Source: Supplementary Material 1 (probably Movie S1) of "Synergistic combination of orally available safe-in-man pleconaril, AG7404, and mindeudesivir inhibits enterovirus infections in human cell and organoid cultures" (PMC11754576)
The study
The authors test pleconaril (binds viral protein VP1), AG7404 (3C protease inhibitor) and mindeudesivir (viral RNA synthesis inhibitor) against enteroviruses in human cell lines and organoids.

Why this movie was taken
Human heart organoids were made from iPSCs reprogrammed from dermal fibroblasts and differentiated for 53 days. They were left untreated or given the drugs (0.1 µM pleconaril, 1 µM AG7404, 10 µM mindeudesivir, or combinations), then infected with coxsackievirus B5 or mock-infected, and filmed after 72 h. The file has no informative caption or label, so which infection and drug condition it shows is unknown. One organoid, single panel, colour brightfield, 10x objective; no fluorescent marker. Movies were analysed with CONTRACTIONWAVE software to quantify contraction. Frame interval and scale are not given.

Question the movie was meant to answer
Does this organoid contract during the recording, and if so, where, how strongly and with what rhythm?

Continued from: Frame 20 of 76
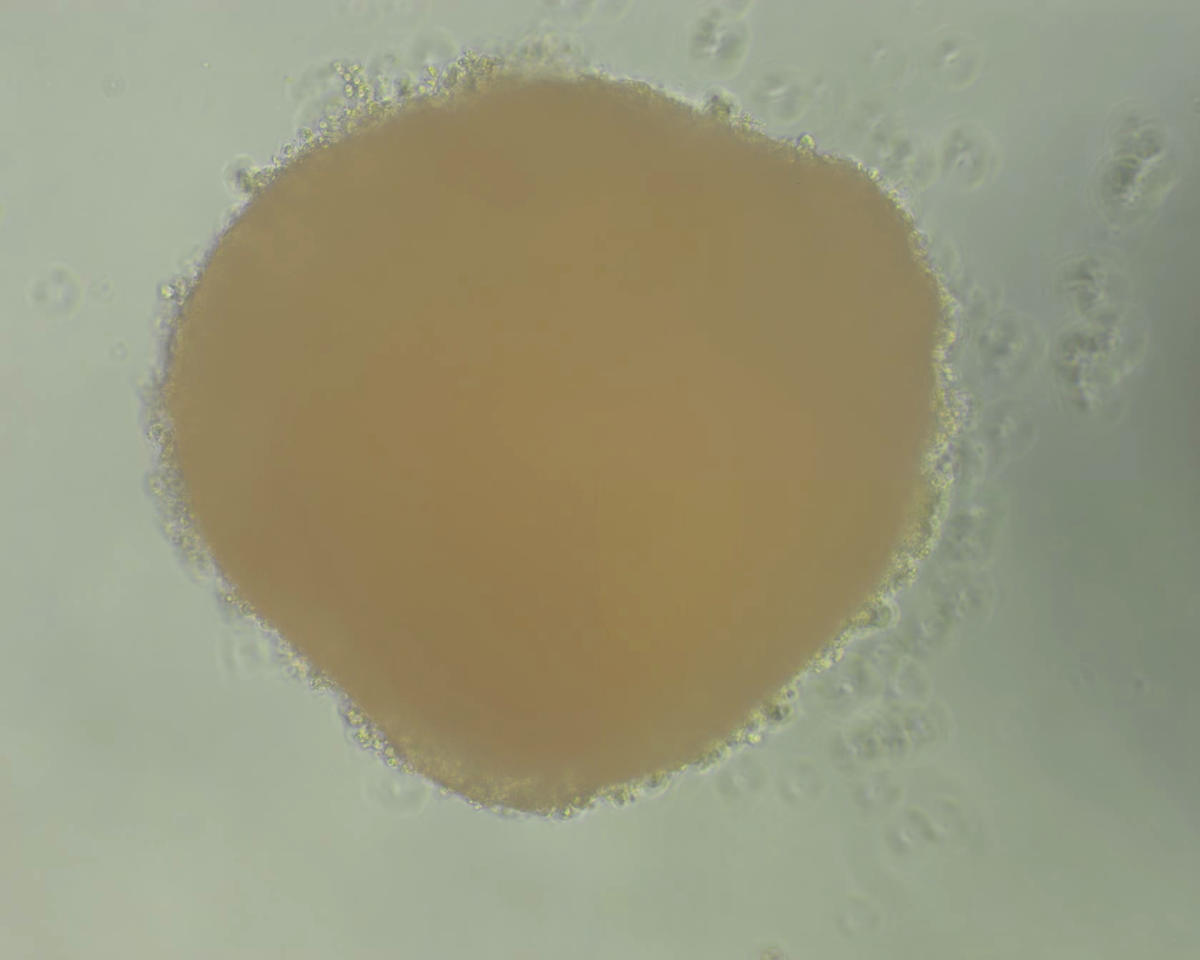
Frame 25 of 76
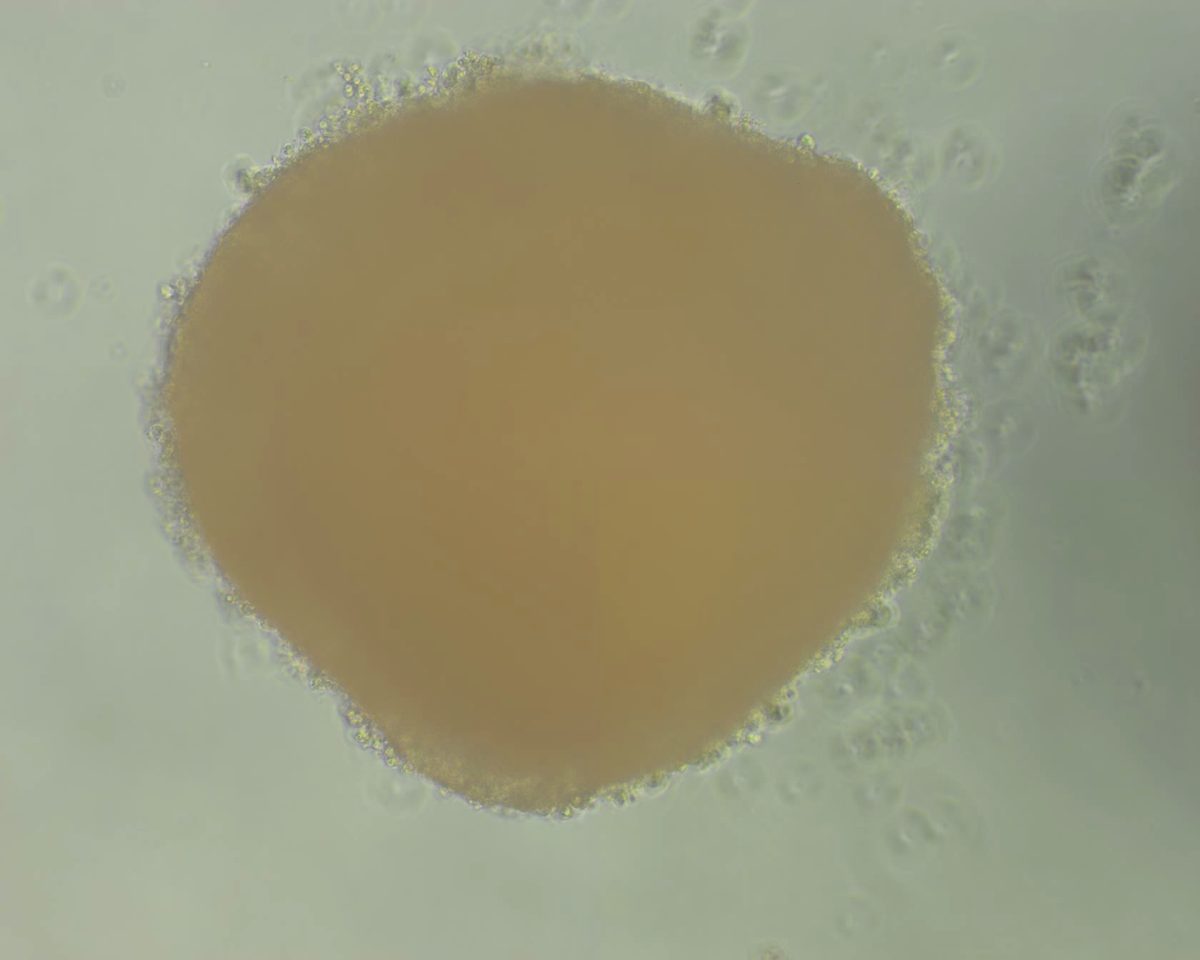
The heart muscle still does not visibly shorten. Through these five frames the margin and its attached cells neither move inward nor recoil, and the shading in the opaque core again changes in compression blocks without moving any edge.

In the companion recordings, where organoids from the same study beat every 6 to 7.5 frames, each contraction and relaxation spreads over several frames, so at the same frame interval a twitch of that kind could not hide between two of these frames. Those beats shift rim features by a few tenths of a percent to about one percent of the organoid's width and then bring them back; nothing like that recurs here. The first third of the recording would have held three or four beats at their pace, so this organoid is beating more slowly, too weakly to see, or not at all. A slow-beating organoid could still be in diastole, and infection and drug condition stay open.

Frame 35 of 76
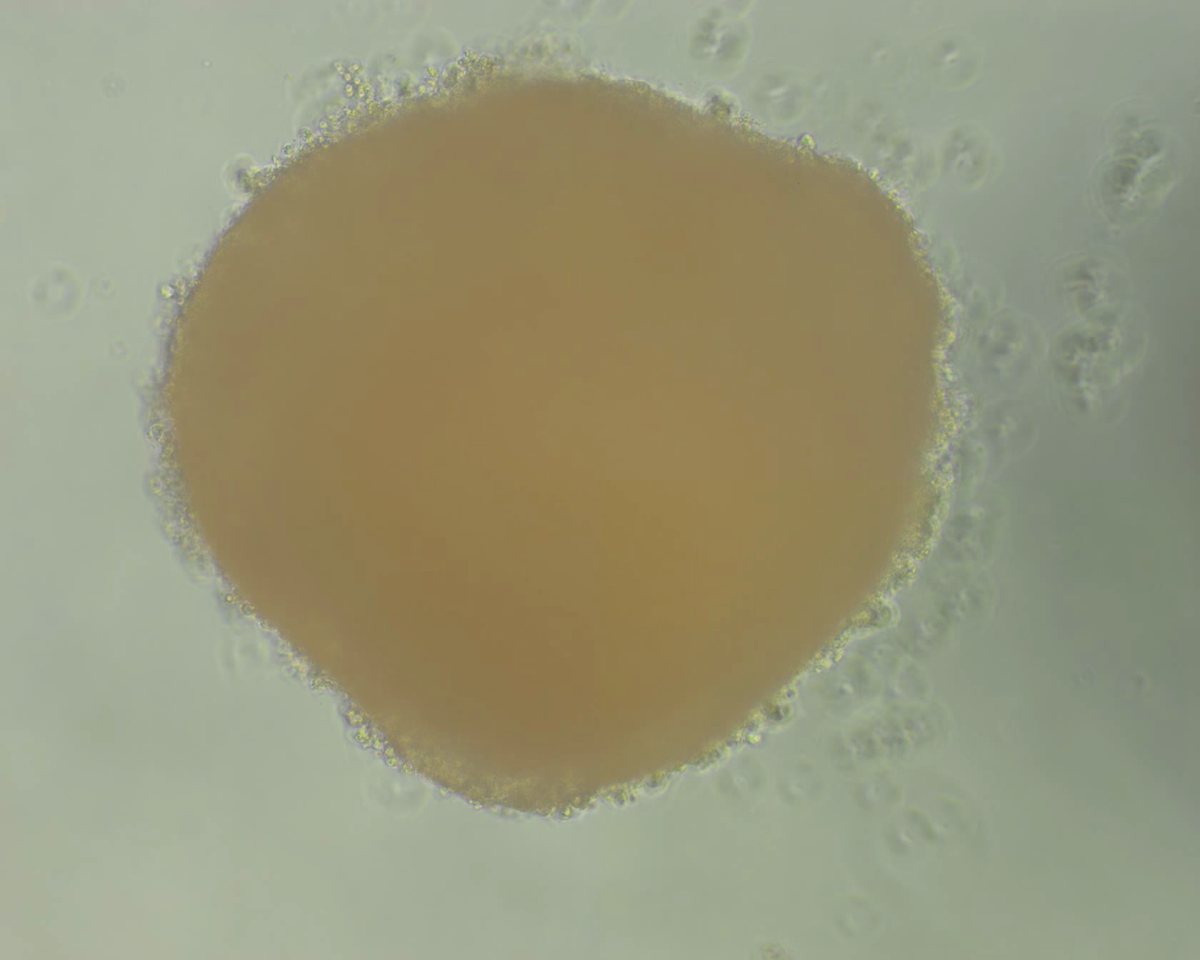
The heart muscle stays mechanically quiet through these ten frames: the margin neither draws in nor rebounds, and the attached cells keep their spacing around the rim. The tint of the opaque core drifts in compression blocks, with no tissue edge moving along with it.

The stillness also bears on disordered beating. If patches of outer cardiomyocytes had lost gap-junction coupling and were firing out of step, neighbouring stretches of rim should jitter independently even while the overall outline held, and no such local twitching is seen. That weakens the idea of visible uncoordinated beating at the surface, leaving muscle at rest between beats, muscle that no longer contracts, or shortening too small or too deep to resolve. Nearly half the recording is now without a clear beat, about as long as four or five beats in the companion organoids if the frame interval is shared, so a pause would have to be unusually long. Stillness alone cannot assign this organoid to an infection or drug condition.

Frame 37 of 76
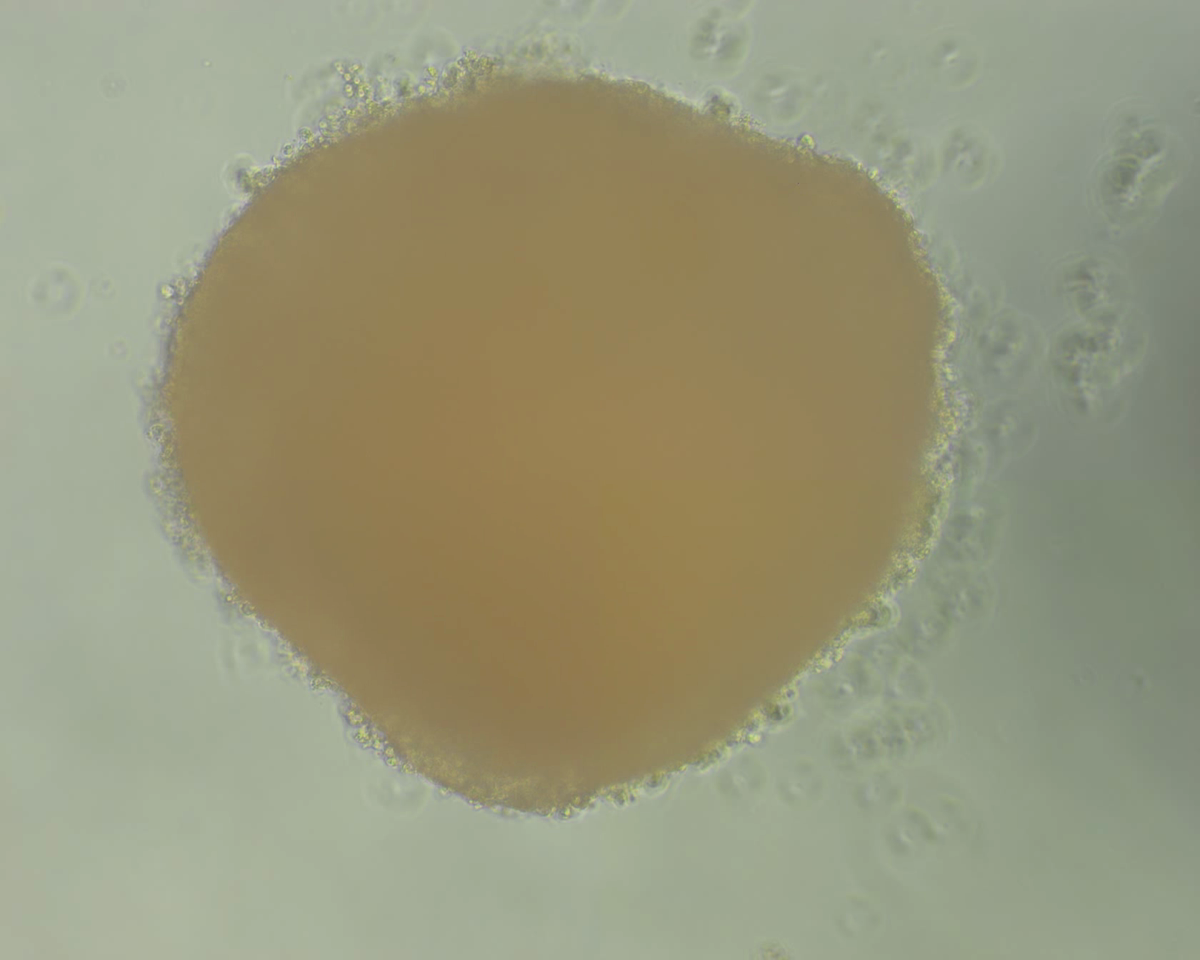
The heart muscle still makes no visible contraction over these two steps. The margin and its attached cells hold their positions, including the stretches of lower rim nearest the changed shading, and the core alters only in compression blocks.

The rounded cells on the rim need not be alive or contractile to be useful here: even dying cells stuck to the surface would be carried along if the muscle beneath them shortened. Their stillness therefore reports on the underlying tissue, which is either relaxed, not being excited, or unable to turn excitation into enough force to deform the mass. Brightfield cannot show membrane voltage or calcium, so cardiomyocytes that still fire but no longer pull would look the same as electrically silent ones. Almost half the recording has now passed without a beat, but its real duration is unknown, so a long pause remains possible and the infection and drug condition stays open.

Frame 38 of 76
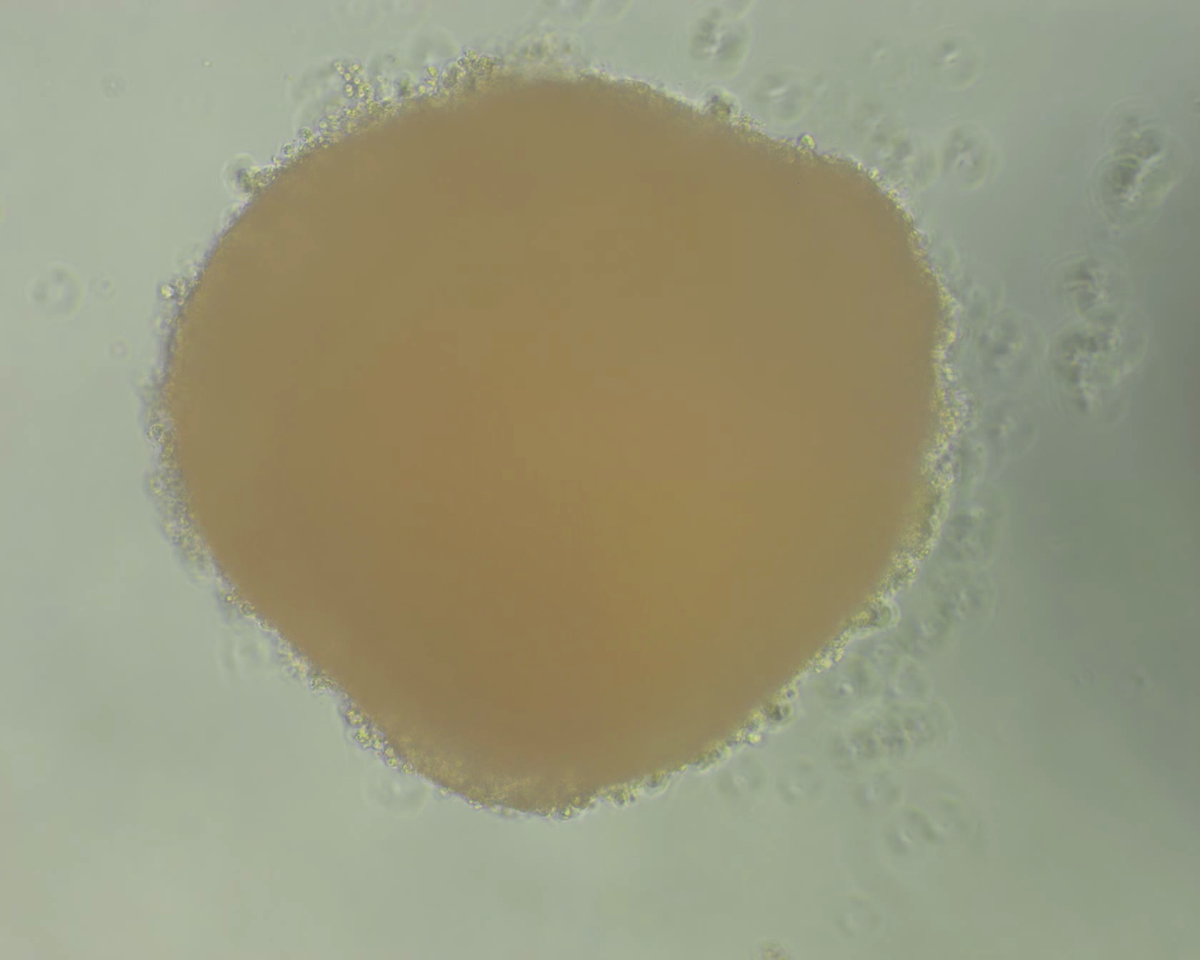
The heart muscle does not visibly shorten over this single step, which reaches the midpoint of the recording: the organoid's margin and the rounded cells attached to it hold their places. The mottling in the core changes in compression blocks and carries no tissue edge with it.

So the outer cardiomyocytes still show neither the start of a contraction nor a relaxation from one, and no pacemaking cell has visibly triggered a beat that spread to the rim. Healthy muscle could look like this in a long diastole, with pacemaker currents slowly bringing its membranes toward threshold, or at a stable resting potential with no pacemaking at all. In injured muscle, lost excitability, failed calcium release or damaged sarcomeres would leave the same still outline. One more quiet frame does not choose among these, and it adds nothing about infection or drug protection.

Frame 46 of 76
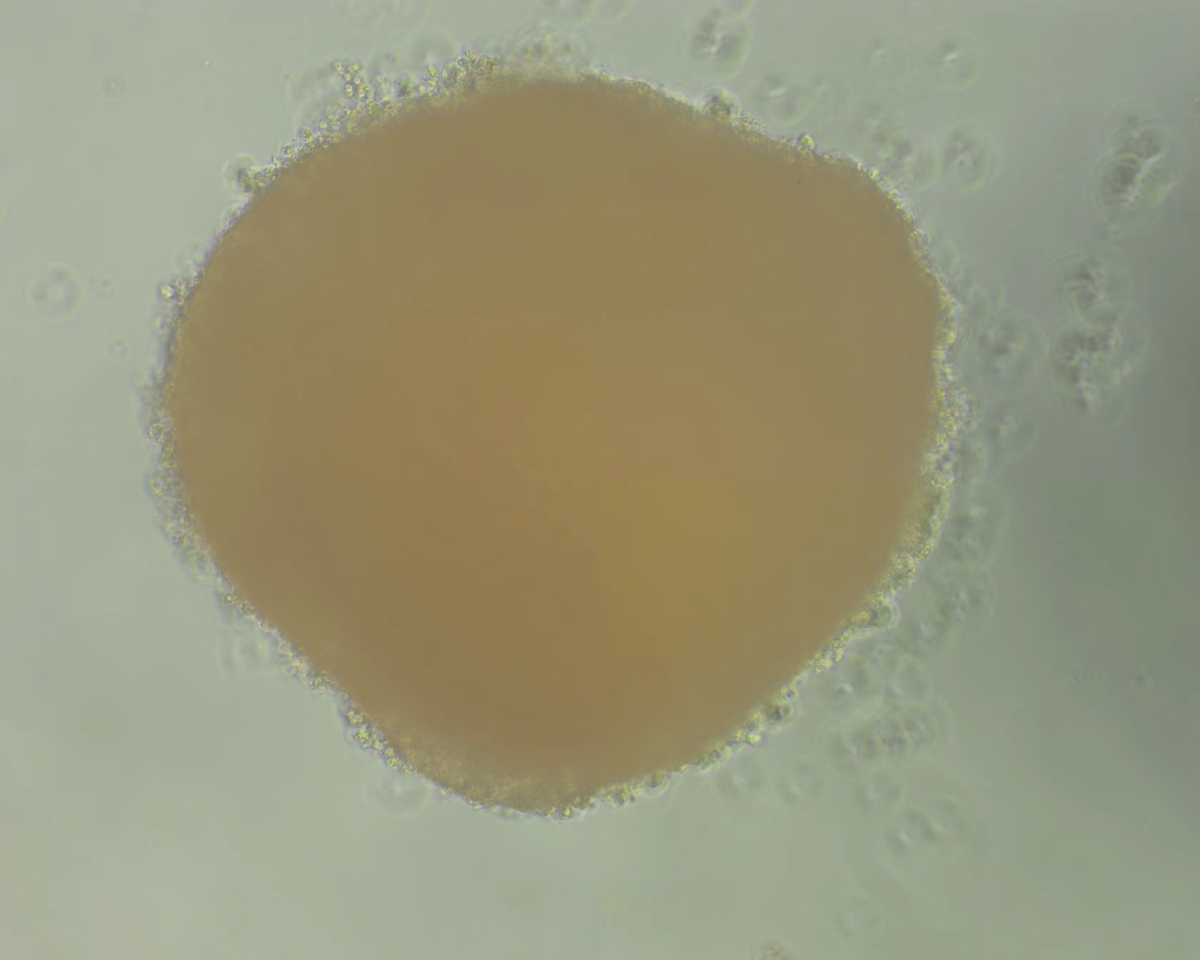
The heart muscle still shows no beat over these eight frames: the margin neither draws in nor rebounds, and the rounded cells attached to it keep their places around the rim. The sharp-sided patches that come and go in the featureless core are compression and carry no tissue edge with them.

A still outline shows that force is not visibly changing, not that it is zero. Cardiomyocytes overloaded with calcium can stay contracted, and those that run out of ATP can lock in rigor because myosin cannot release actin. Either could follow viral injury, but so could oxygen shortage in a large organoid. Relaxed diastolic muscle would look the same here, since no earlier, looser shape is available for comparison. About 60% of the recording has now passed without a visible beat, but its unknown duration still leaves room for a long pause, and the condition stays open.

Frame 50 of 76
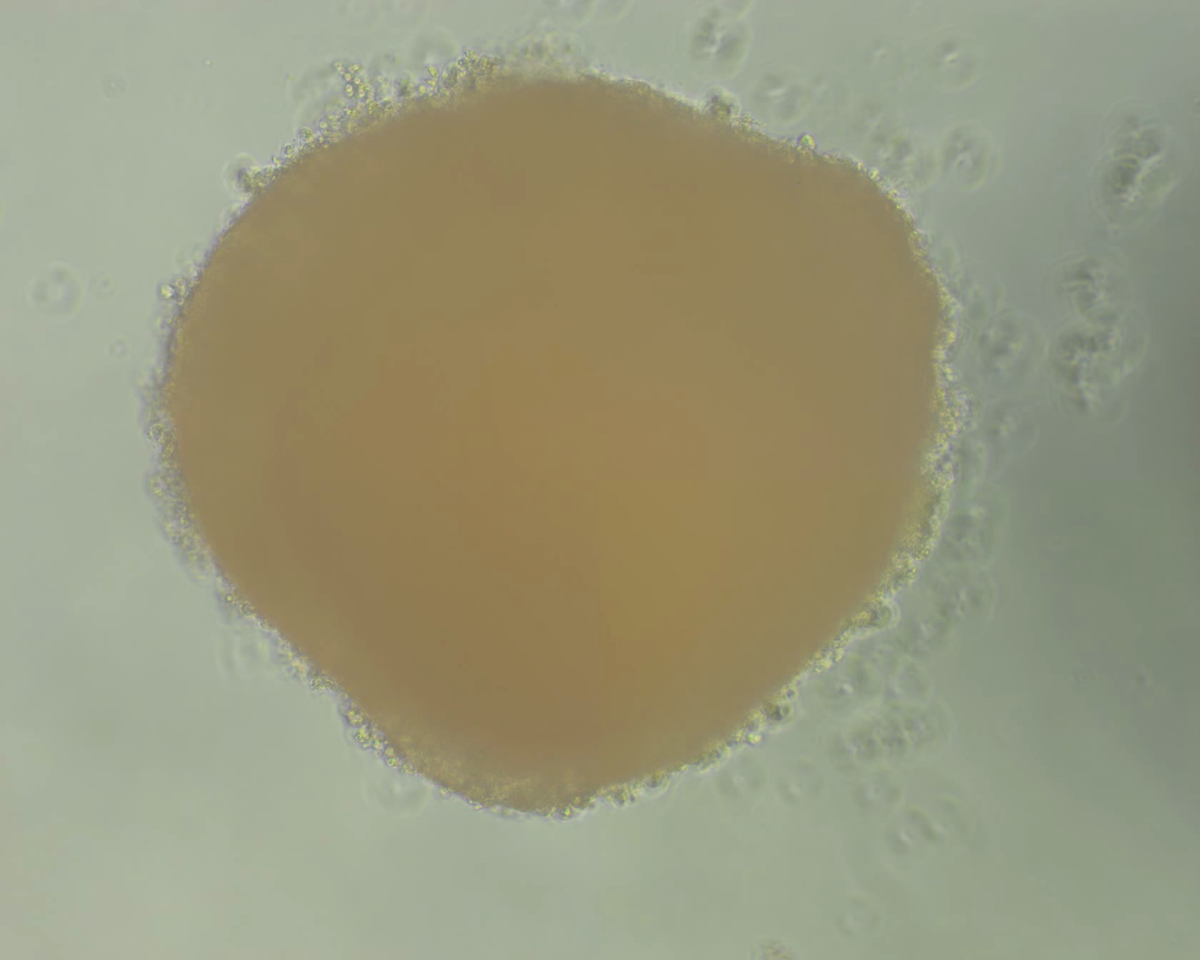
The heart muscle still makes no visible contraction over these four frames: the margin and its attached rounded cells hold their positions at every step, and the core changes only in compression blocks that displace no tissue edge.

Two-thirds of the recording has now passed without a beat, but a silent organoid need not be an injured one. As iPSC-derived cardiomyocytes mature, they often gain inward-rectifier potassium current and lose HCN pacemaker current, so their membranes rest more stably and may stop firing spontaneously while remaining able to contract if stimulated. Cooling during filming would also slow pacemaking: in one study iPSC-derived cardiomyocytes beat more slowly as they cooled and stopped at about 20 °C [PMC10098744]. No stimulus is visible here to test excitability, so quiescent, slow-beating and virus-damaged muscle remain indistinguishable, and the condition stays open.

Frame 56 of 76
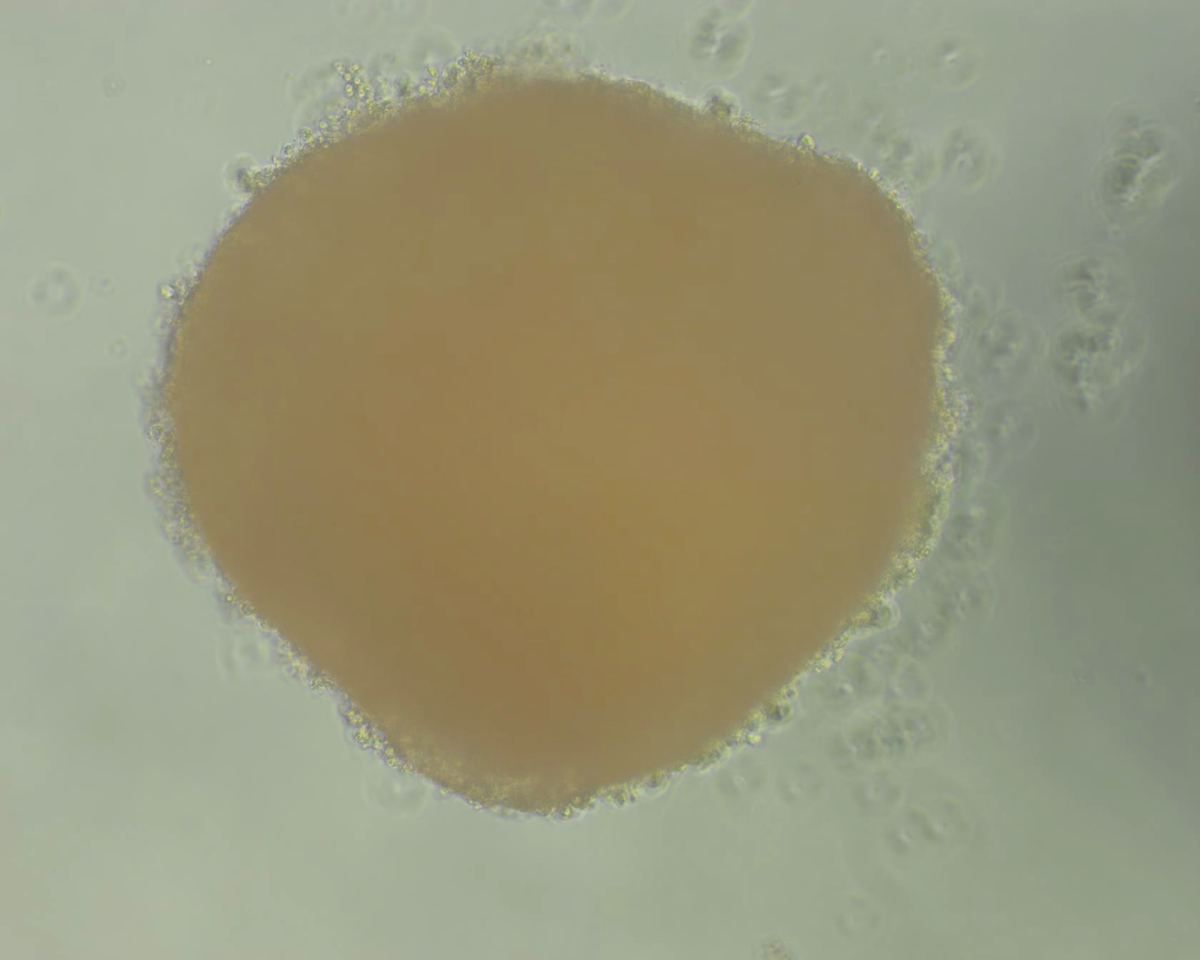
The heart muscle remains mechanically silent through these six frames: the organoid's margin and the rounded cells attached to it hold their positions at every step. The core's tint changes at frame 56 without displacing any edge, so it is an encoding refresh and not thickening muscle.

The accumulated stillness now limits the possible rhythm. If the frames are spaced as in the companion recordings, these 56 would have held seven to nine beats of those organoids. At the 0.5 to 1.3 beats per second measured in other iPSC-derived cardiomyocytes [PMC10098744], that spacing would make 56 frames roughly 6 to 18 seconds, longer than one ordinary diastole. A much faster frame rate would leave room for a pause, and with widely spaced frames rare beats could fall in between. Slow, quiescent or failed muscle therefore becomes much likelier than regular, visible beating, without showing whether virus is the cause.

